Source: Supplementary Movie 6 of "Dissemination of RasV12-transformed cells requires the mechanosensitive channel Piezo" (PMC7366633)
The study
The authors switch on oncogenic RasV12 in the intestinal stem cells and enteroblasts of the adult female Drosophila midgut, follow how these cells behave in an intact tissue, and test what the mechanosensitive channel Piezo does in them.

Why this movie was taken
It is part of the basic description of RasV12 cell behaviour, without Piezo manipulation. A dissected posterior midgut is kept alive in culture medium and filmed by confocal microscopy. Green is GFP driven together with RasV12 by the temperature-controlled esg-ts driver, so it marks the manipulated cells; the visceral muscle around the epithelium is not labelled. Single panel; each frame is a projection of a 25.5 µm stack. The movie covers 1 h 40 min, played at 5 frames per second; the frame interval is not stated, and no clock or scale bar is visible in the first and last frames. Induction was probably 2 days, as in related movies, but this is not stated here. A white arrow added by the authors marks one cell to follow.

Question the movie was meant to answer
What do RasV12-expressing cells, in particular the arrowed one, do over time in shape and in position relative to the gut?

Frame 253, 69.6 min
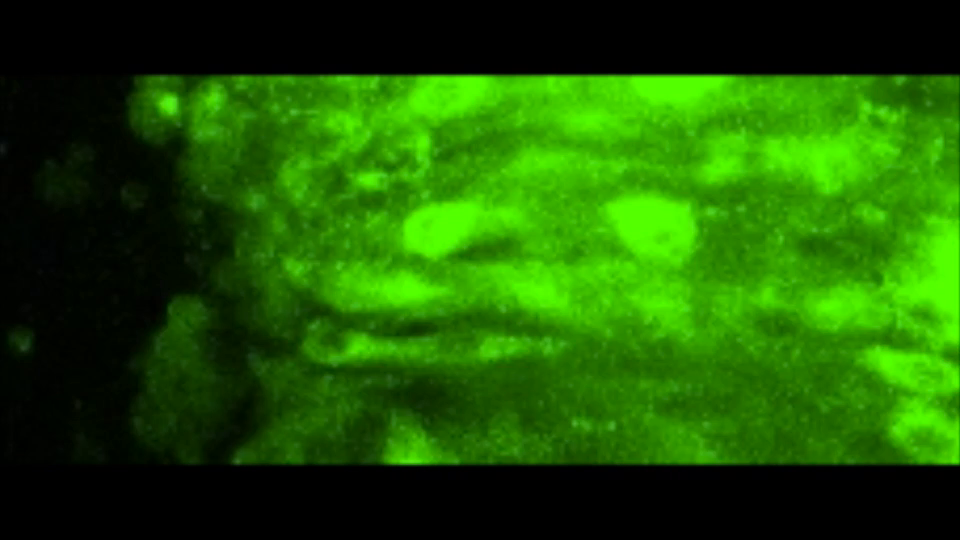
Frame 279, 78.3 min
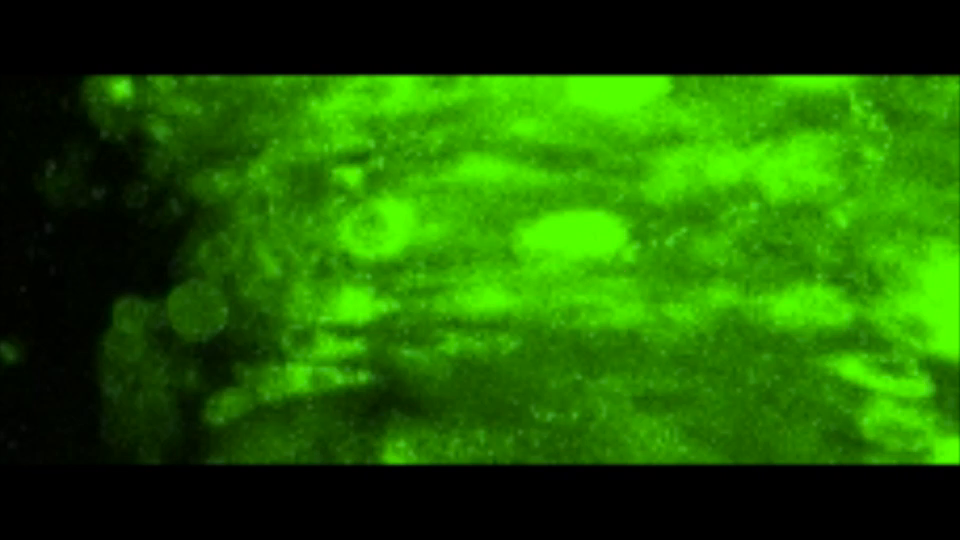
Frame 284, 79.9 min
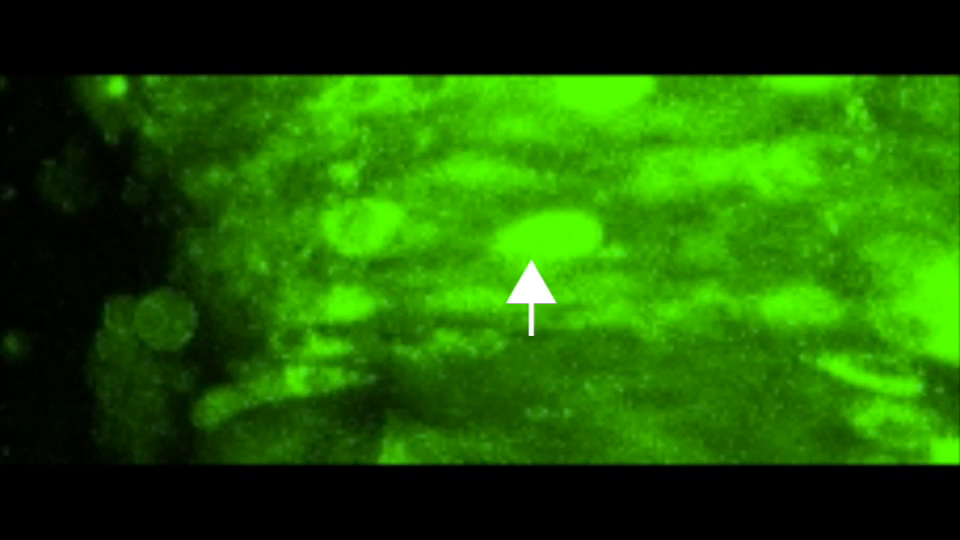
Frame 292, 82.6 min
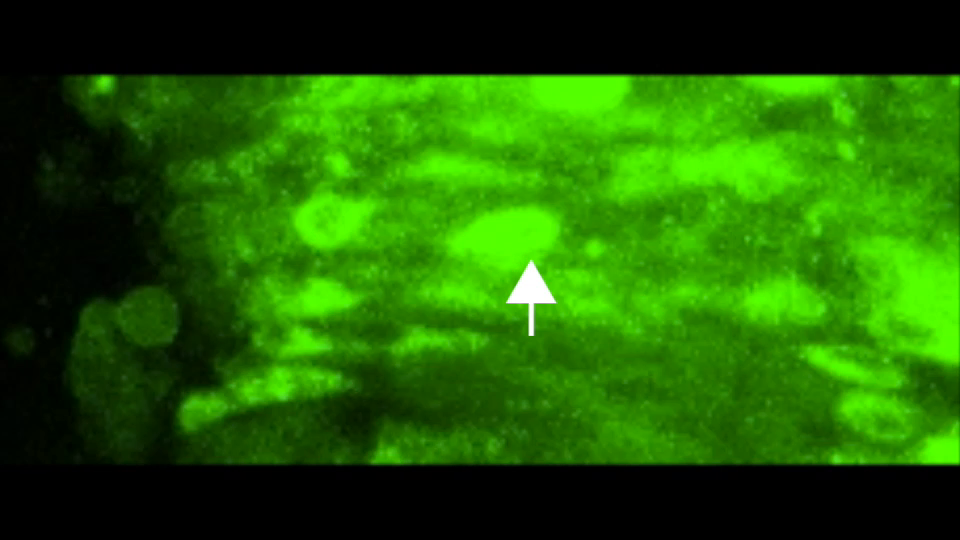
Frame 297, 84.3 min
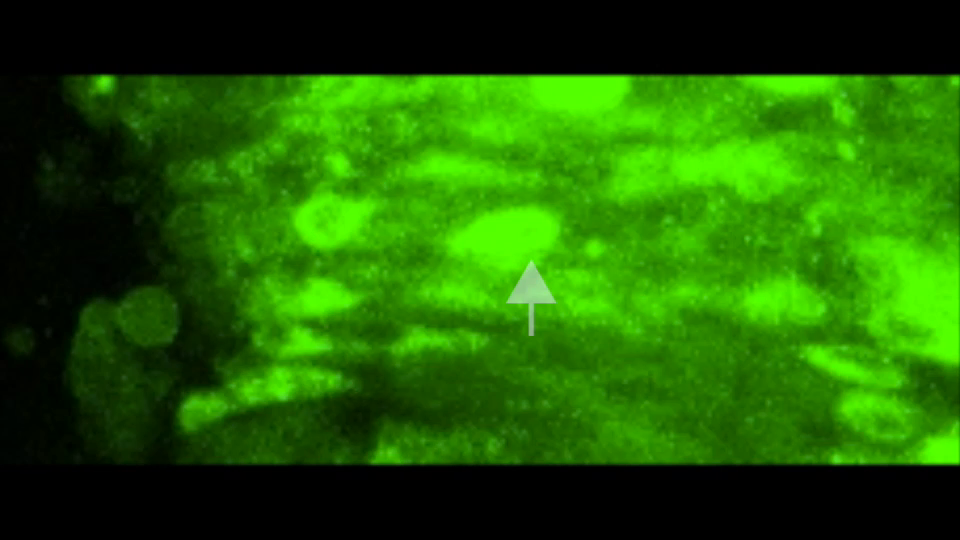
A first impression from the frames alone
The cell may have left its layer in depth before it crossed the visible margin. Seen: early on the cell is diffuse, tapered and shows a dark interior. From about 77 min it is crisp-edged, nearly uniformly bright and outpaces cells on all sides, and it then overlaps the teardrop cell without pushing it aside. Inference: it may have moved toward the basal surface, or outside the muscle, well before the lunge, and then slid along the outside of the gut. If so, the lateral exit at about 91 min is only when it slides past the silhouette, and the true exit is earlier and invisible in a projection. Saturation and refocusing could produce the same sharpening.

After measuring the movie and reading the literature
Escaping cell broke loose before its visible exit
In one fly gut, one Ras-transformed cell that seems to leave suddenly had already been sliding past its neighbours for roughly 12 to 20 minutes, but this flattened movie cannot show whether it had already come out through the gut wall.

What would decide the depth claim, the z stack or a muscle label, is not in this movie, so depth stays untested. What follows concerns one cell in one gut.

The authors say this RasV12 cell slips out through a vesicle-rich region, with stills in Supp. Fig. 7. The first reader suggested that it left its layer in depth long before crossing the margin.

The file contains about 50 images two minutes apart. The whole tissue flows leftward, and until about 66 min the arrowed cell moves within the range of its neighbours. Between 74 and 86 min it covers 130 px, while 10 of 10 other tracked features cover 35 to 79 px. By 86 min it leads the median neighbour by about 17 µm, and the fastest, the teardrop cell, by about 13 µm. Its front then jumps about 34 µm in one interval. The cell therefore came loose 12 to 22 minutes before the lunge at 88 min, depending on the reference. That is the solid part.

Its clipped fraction roughly doubles, unevenly, from 0.36 to 0.7-0.8, while the adjacent teardrop dims and the field stays constant. The change belongs to the cell, by rounding up, thickening or moving nearer the lens; the first rise, at 60 min, precedes the decoupling. Its border does not sharpen, so 'crisp' means clipped. The 'overlap' rests on one image and fits partial overlap or simple contact; the teardrop is not displaced.

Was the cell already outside? Disseminated cells on the outer gut surface are the paper's own readout, and sliding past an undisturbed neighbour suits such a cell. But a cell between epithelium and damaged muscle could also slide. This one stays elongated until 86 min and is nearly round only after the jump, which favours confinement until then. Patches just ahead of it moved further than the tissue, which could mean pushing, or tracking error. After exit it keeps pace with the gut edge. I put the outer surface at about 40% and the authors' late exit at about 45%. Cause and driving force are untested.

No second case was found in five movies. Movie 5 is a blebbing exit. A screen of four others found no excess of sliding cells in RasV12 over control (22 of 5,632 against 29 of 5,299 tracks), but it also failed to pick out the known cell, so it proves nothing. The source paper already reports slipping and basal exit. New here is only the measured decoupling and its timing in one cell.

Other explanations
1. Slides beneath a damaged muscle/matrix layer and pops out at the edge through a compromised zone (the authors' 'slip out'). For: elongated until 86 min, single abrupt 34 µm jump, rounding on exit, vesicles at that margin; patches ahead may be pushed. Against: nothing decisive; not tested. About 45%.
2. Saturation or focus only. Explains apparent crispness, not the relative displacement; the teardrop dims while this cell brightens. About 5%.
3. Rolling or contraction parallax. The whole field flows left and speed varies with position (35-79 px in 12 min), so much raw motion is drift. The excess over the fastest neighbour (1.6 times) would still need a much larger radius from the roll axis than its neighbours on all sides. About 5% as full explanation.
4. Passive push on a loosened or dying cell by flow or contraction. No viability marker; the lunge is unfilmed. Concerns the driving force and is compatible with either depth; not excluded.
5. Expelled through a cut or torn site. None visible; not excluded without a muscle label.

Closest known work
PMC7366633 (opened, the source) is the nearest: same cell, same slipping exit, and fixed cells outside the muscle on the gut surface. Left as new: only the measured relative motion and its timing, in 1 cell.
PMC6534551 (opened, passages): Apc-Ras-Snail midgut tumour cells breach muscle and basal lamina and are found outside the gut and along trachea; fixed tissue, collective, live imaging named as future work.
PMC10624923 (abstract only, not opened): RasV12 cells in Wnt-activated mammalian epithelium delaminate basally, then invade diffusely; different system.

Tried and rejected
Edge sharpness as a depth cue: no increase, against the reading. Overlap area as proof of layering: fits overlap or abutment. Patches ahead of, above, below and behind the cell: ahead 46-82 px leftward, others scattered, some matches poor (NCC down to 0.58) or probably locked onto the cell; no conclusion. Automated sliding-cell screen: no RasV12 enrichment and failed positive control; discarded. Template tracking of the arrowed cell through the lunge failed (NCC 0.33), so the jump rests on segmentation. Global gain, focus, bleaching: stable. Splices or repeated frames: six-fold holding only.

